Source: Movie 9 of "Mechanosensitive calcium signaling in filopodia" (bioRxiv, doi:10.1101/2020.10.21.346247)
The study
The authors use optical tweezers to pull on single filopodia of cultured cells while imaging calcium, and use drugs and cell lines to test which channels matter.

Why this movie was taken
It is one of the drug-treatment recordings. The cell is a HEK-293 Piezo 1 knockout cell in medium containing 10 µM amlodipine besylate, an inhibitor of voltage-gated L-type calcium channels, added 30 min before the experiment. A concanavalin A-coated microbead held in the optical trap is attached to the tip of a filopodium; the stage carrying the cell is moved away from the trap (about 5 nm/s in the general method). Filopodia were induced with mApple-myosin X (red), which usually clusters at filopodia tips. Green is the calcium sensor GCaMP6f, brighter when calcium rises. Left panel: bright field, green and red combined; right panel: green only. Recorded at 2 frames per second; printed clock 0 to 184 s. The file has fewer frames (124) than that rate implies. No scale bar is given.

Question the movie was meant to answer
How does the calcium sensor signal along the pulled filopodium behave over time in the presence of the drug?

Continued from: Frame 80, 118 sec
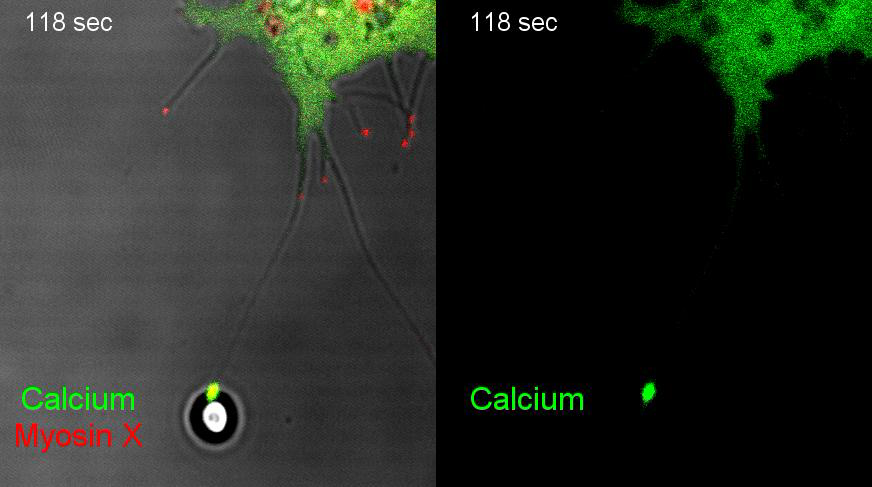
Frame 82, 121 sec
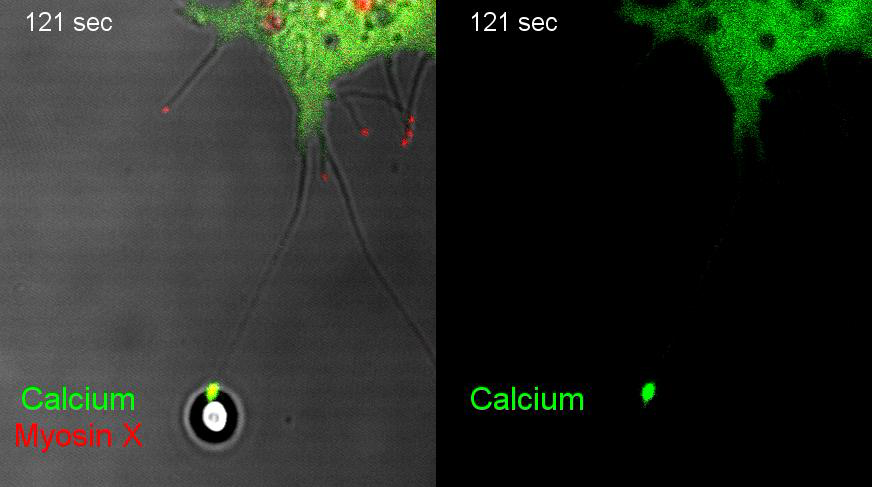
The loaded filopodium's shaft falls back to near baseline while its tip stays on the plateau. The basal GCaMP6f signal left at 118 s thins by 120 s, and by 121 s the shaft carries only scattered specks near noise, while the tip spot keeps its size and brightness. Whatever raised the shaft signal around 112 s was therefore transient and not sustained by the tip, which argues against calcium spreading freely between them. The cell body is no dimmer, and both long shafts now show similar short signal at their bases, so the loaded one no longer stands out.

The base of the loaded shaft stays in its new position, alongside the short filopodium, and the two can no longer be told apart. The short one's myosin X spot lies on the joined shaft at 120 s, slightly farther from the cell, and is gone by 121 s, while its neighbour's persists. Lasting contact is therefore more likely than the short filopodium simply tilting away, and its myosin X may have left the tip or gone out of focus. The link to the bead holds (nominal 605 nm).

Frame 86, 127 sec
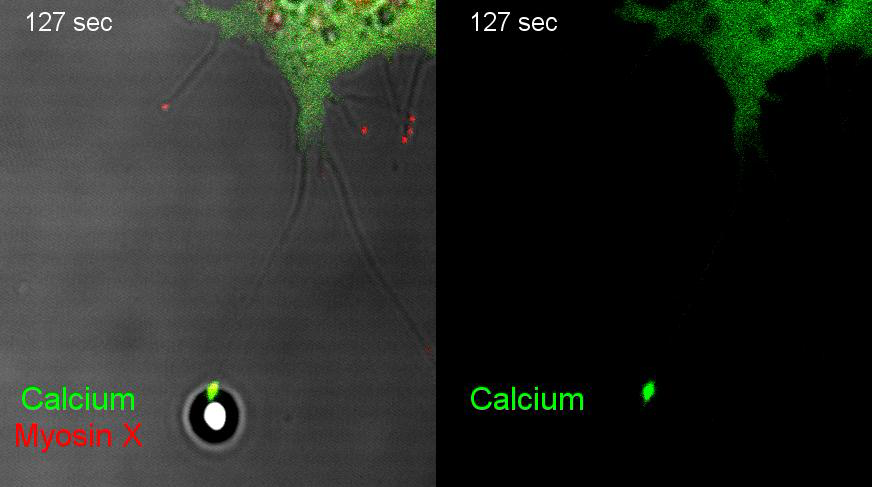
The loaded filopodium gives a second brief shaft signal, again without a matching change at its tip. Faint basal GCaMP6f at 123 s becomes a nearly continuous streak through the cell-side half by 124 s, breaks up by 126 s and is almost gone by 127 s. The long free shaft brightens only at its base. At 124 s the cell body, tip and free shaft look as they did just before, so refocusing does not readily explain its onset. A repeated small calcium rise is possible despite the drug, as is a pulse of sensor-rich cytoplasm entering the base. The streak has no visible front.

From 126 to 127 s the pull itself ends. The coverslip stops moving, and the bead, which has followed about 70% of its travel, soon stops too (nominal 635 nm). In the same seconds the cell body dims by about a quarter, myosin X dims, both long shafts thin and the bead's centre turns uniformly bright, so the focus has changed and the streak's disappearance is less certain than its start. A loose bead appears at the edge of the field at 126 s, several bead widths from the trap. The trapped bead's track shows no jump, so a collision is unlikely.

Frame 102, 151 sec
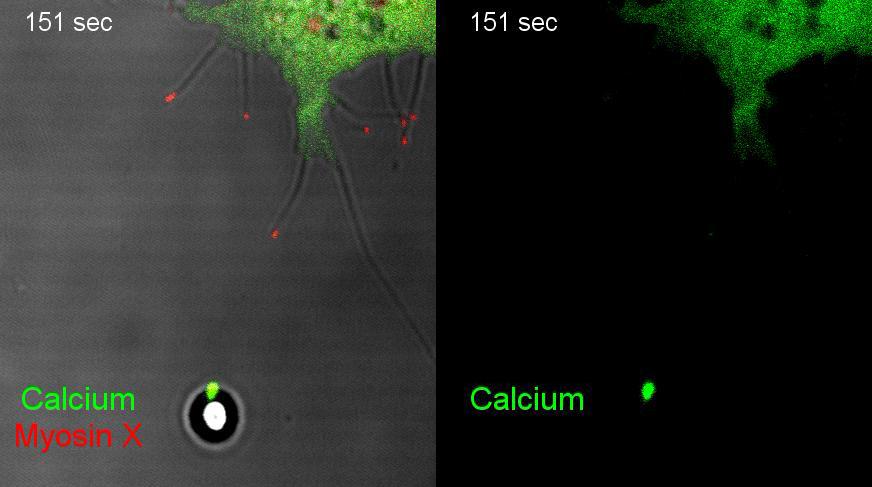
The filopodium's core appears to let go of its tip and is drawn back toward the cell. A faint myosin X spot appears part-way along the shaft by 131 to 133 s, but a thinner line still runs on from it to the bead until about 142 s. This fits an actin core that has broken or slipped from the tip and is retreating inside a membrane tube. The spot first creeps back at roughly 50 nm/s, if the stage ran at its nominal speed, within the range of rearward myosin X movement in other pulled filopodia (31 to 84 nm/s; PMC6689027). From about 144 s the line beyond it disappears and the spot retreats several times faster, as if released tube and shaft recoil or shorten together. The bead does not spring back, so it gives no reading of the force at release.

Faint GCaMP6f runs along the shaft from 133 to 142 s, then is gone by 145 s as the fast retreat begins, so a brief calcium rise may have accompanied the last of the connection. The bead-bound spot stays bright, perhaps as a sealed, calcium-loaded fragment, and becomes less elongated as the line is lost.

Beside the side projection, another filopodium's myosin X tip moves steadily outward from 139 s, consistent with extension.

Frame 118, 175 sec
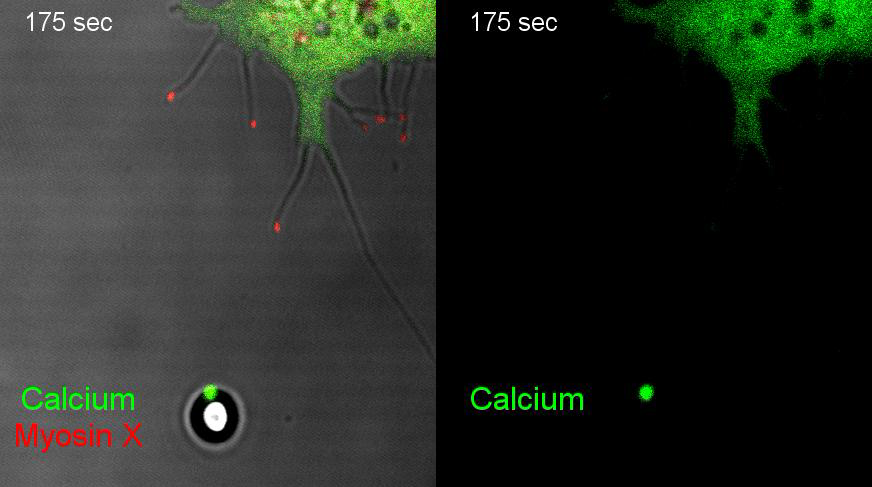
The released filopodium has stopped its fast retraction and now behaves like an unattached one. Its myosin X tip hardly moves until about 163 s, then drifts back only slightly as the cell corner withdraws, so the shaft keeps roughly its length. Tip actin assembly and rearward flow may be near balance again. The coverslip is no longer moving, so the corner's narrowing and retreat are the cell's own contraction or retraction.

GCaMP6f shows no lasting calcium rise in the unloaded shaft. Signal reaches farther along the base of the long free filopodium, probably cytoplasm left there as the corner narrows.

The remnant on the bead becomes compact and rounded while its GCaMP6f signal stays bright. Rounding fits a sealed membrane fragment relaxing without tether tension, though rotation could look the same. If sealed, it could not pass calcium back to the cell. The bead creeps back by only about a tenth of the distance it was drawn, so it is not simply returning to a free trap centre; residual attachment, or contact with a surface, could hold it.

A short filopodium left of the corner extends until about 161 s, then draws back slightly with the corner.

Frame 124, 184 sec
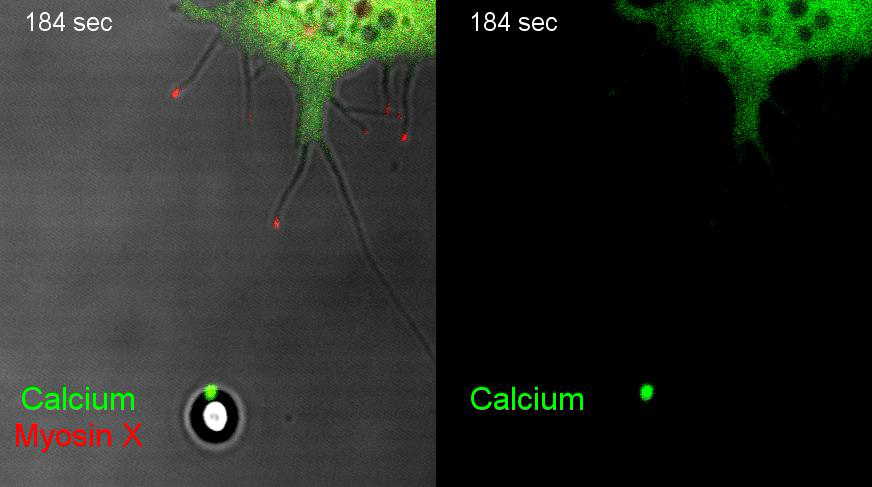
The released filopodium stays settled. Its myosin X tip shifts only slightly, along with the cell corner, and its shaft shows no GCaMP6f signal, so losing the load produced no delayed calcium rise. The long free filopodium keeps its short basal signal.

The remnant on the bead is still bright about 40 s after the last visible connection to the shaft was lost, so its signal needs neither pulling nor connection to the cell. A sealed fragment unable to clear calcium would fit, and the rise from 67 s may even have been early damage or pinching off rather than channel opening. The remnant looks slightly elongated again, which weakens my reading of its rounding as relaxation.

The short filopodium left of the corner steadily loses its myosin X signal from 178 s while its shaft remains visible and draws back a little. Tilting out of focus or motor leaving the tip are both possible.

Overall, with amlodipine and without Piezo1, the pulled shaft showed only weak, transient signals. They favoured the loaded shaft and were clearest at about 109 to 116 s and 124 s, with no strong wave. Without a matched untreated pull, the weakness cannot be credited to the drug from this recording alone.

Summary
This Piezo1-knockout HEK-293 cell extends actin-cored filopodia with myosin X at their tips. The trapped bead holds one by its tip. Until about 126 s the stage carries the cell away, and the bead is drawn after it, nearly one-to-one at first and by about 70% overall. The link therefore transmitted the pull, probably under rising load, though no force in piconewtons can be read.

The loaded shaft stayed dark until about 70 s. The tip's GCaMP6f spot rose modestly from about 51 s, then more than doubled between 65 and 70 s and stayed bright to the end. The shaft showed faint traces at 70 to 88 s, beginning next to the tip, and clearer brief signals peaking at about 112 s and 124 s on the cell side. From about 113 s its base swung sideways to join or overlie a short filopodium, leaving a bend.

By 131 to 133 s a myosin X spot was retreating part-way along the shaft while a thinner line still reached the bead. The line was lost at about 144 s, and the filopodium then shortened quickly and settled by 151 to 154 s. A bright remnant stayed on the bead. The core probably slipped or broke from its tip inside a membrane tube. Free filopodia meanwhile swung, extended and retreated.

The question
The movie answers this partly. The shaft is dark at 0 and 28 s, faintly lit from about 70 to 88 s, dark by 90 s, faint near the tip from 102 s, clearest from 109 to 116 s, near baseline at 121 s, lit again at 124 s, weakly lit from 133 to 142 s and dark from 145 s to the end. The free shaft showed only basal signal. The two clearest signals began without a matching focus change, so they probably reflect calcium or sensor-rich cytoplasm in the loaded shaft. No strong, sustained rise filled it.

The method can show a strong response: in another recording of the same drug treatment (Movie 10), the pulled shaft lights brightly along its length, so cells differ under the drug. In calcium-free medium (Movie 7), the shaft and tip stay dim. The tip rise here may therefore be calcium entry, but tilting or damage could contribute, and it outlasted the link. Without a matched untreated pull of this cell, the movie cannot show how much amlodipine did.

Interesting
1. The tip's GCaMP6f signal rose without a matching cell-body or lasting shaft rise, and persisted after separation. The tip may have become a sealed, calcium-loaded compartment before the visible break. Moderately sure of the separation in behaviour, unsure of the cause. Test with a membrane dye, photobleaching of the tip, and a calcium-insensitive volume marker.

2. Release had two stages: myosin X crept back at roughly 50 nm/s while a thin line still reached the bead, then retreated several times faster once the line was lost. The slow stage is comparable to rearward flow in other pulled filopodia (PMC6689027), suggesting core detachment before tube failure. The bead did not spring back, which remains unexplained. The sequence is fairly clear, the mechanism a guess. Image actin and membrane while recording trap force.

3. The loaded shaft's base joined a neighbouring short filopodium just as its clearest signal faded, and the core let go within about 15 s. Lateral joining may redirect load or drag cytoplasm into the base, or be coincidence. Low confidence; test with membrane and actin labels and repeated pulls beside neighbouring filopodia.

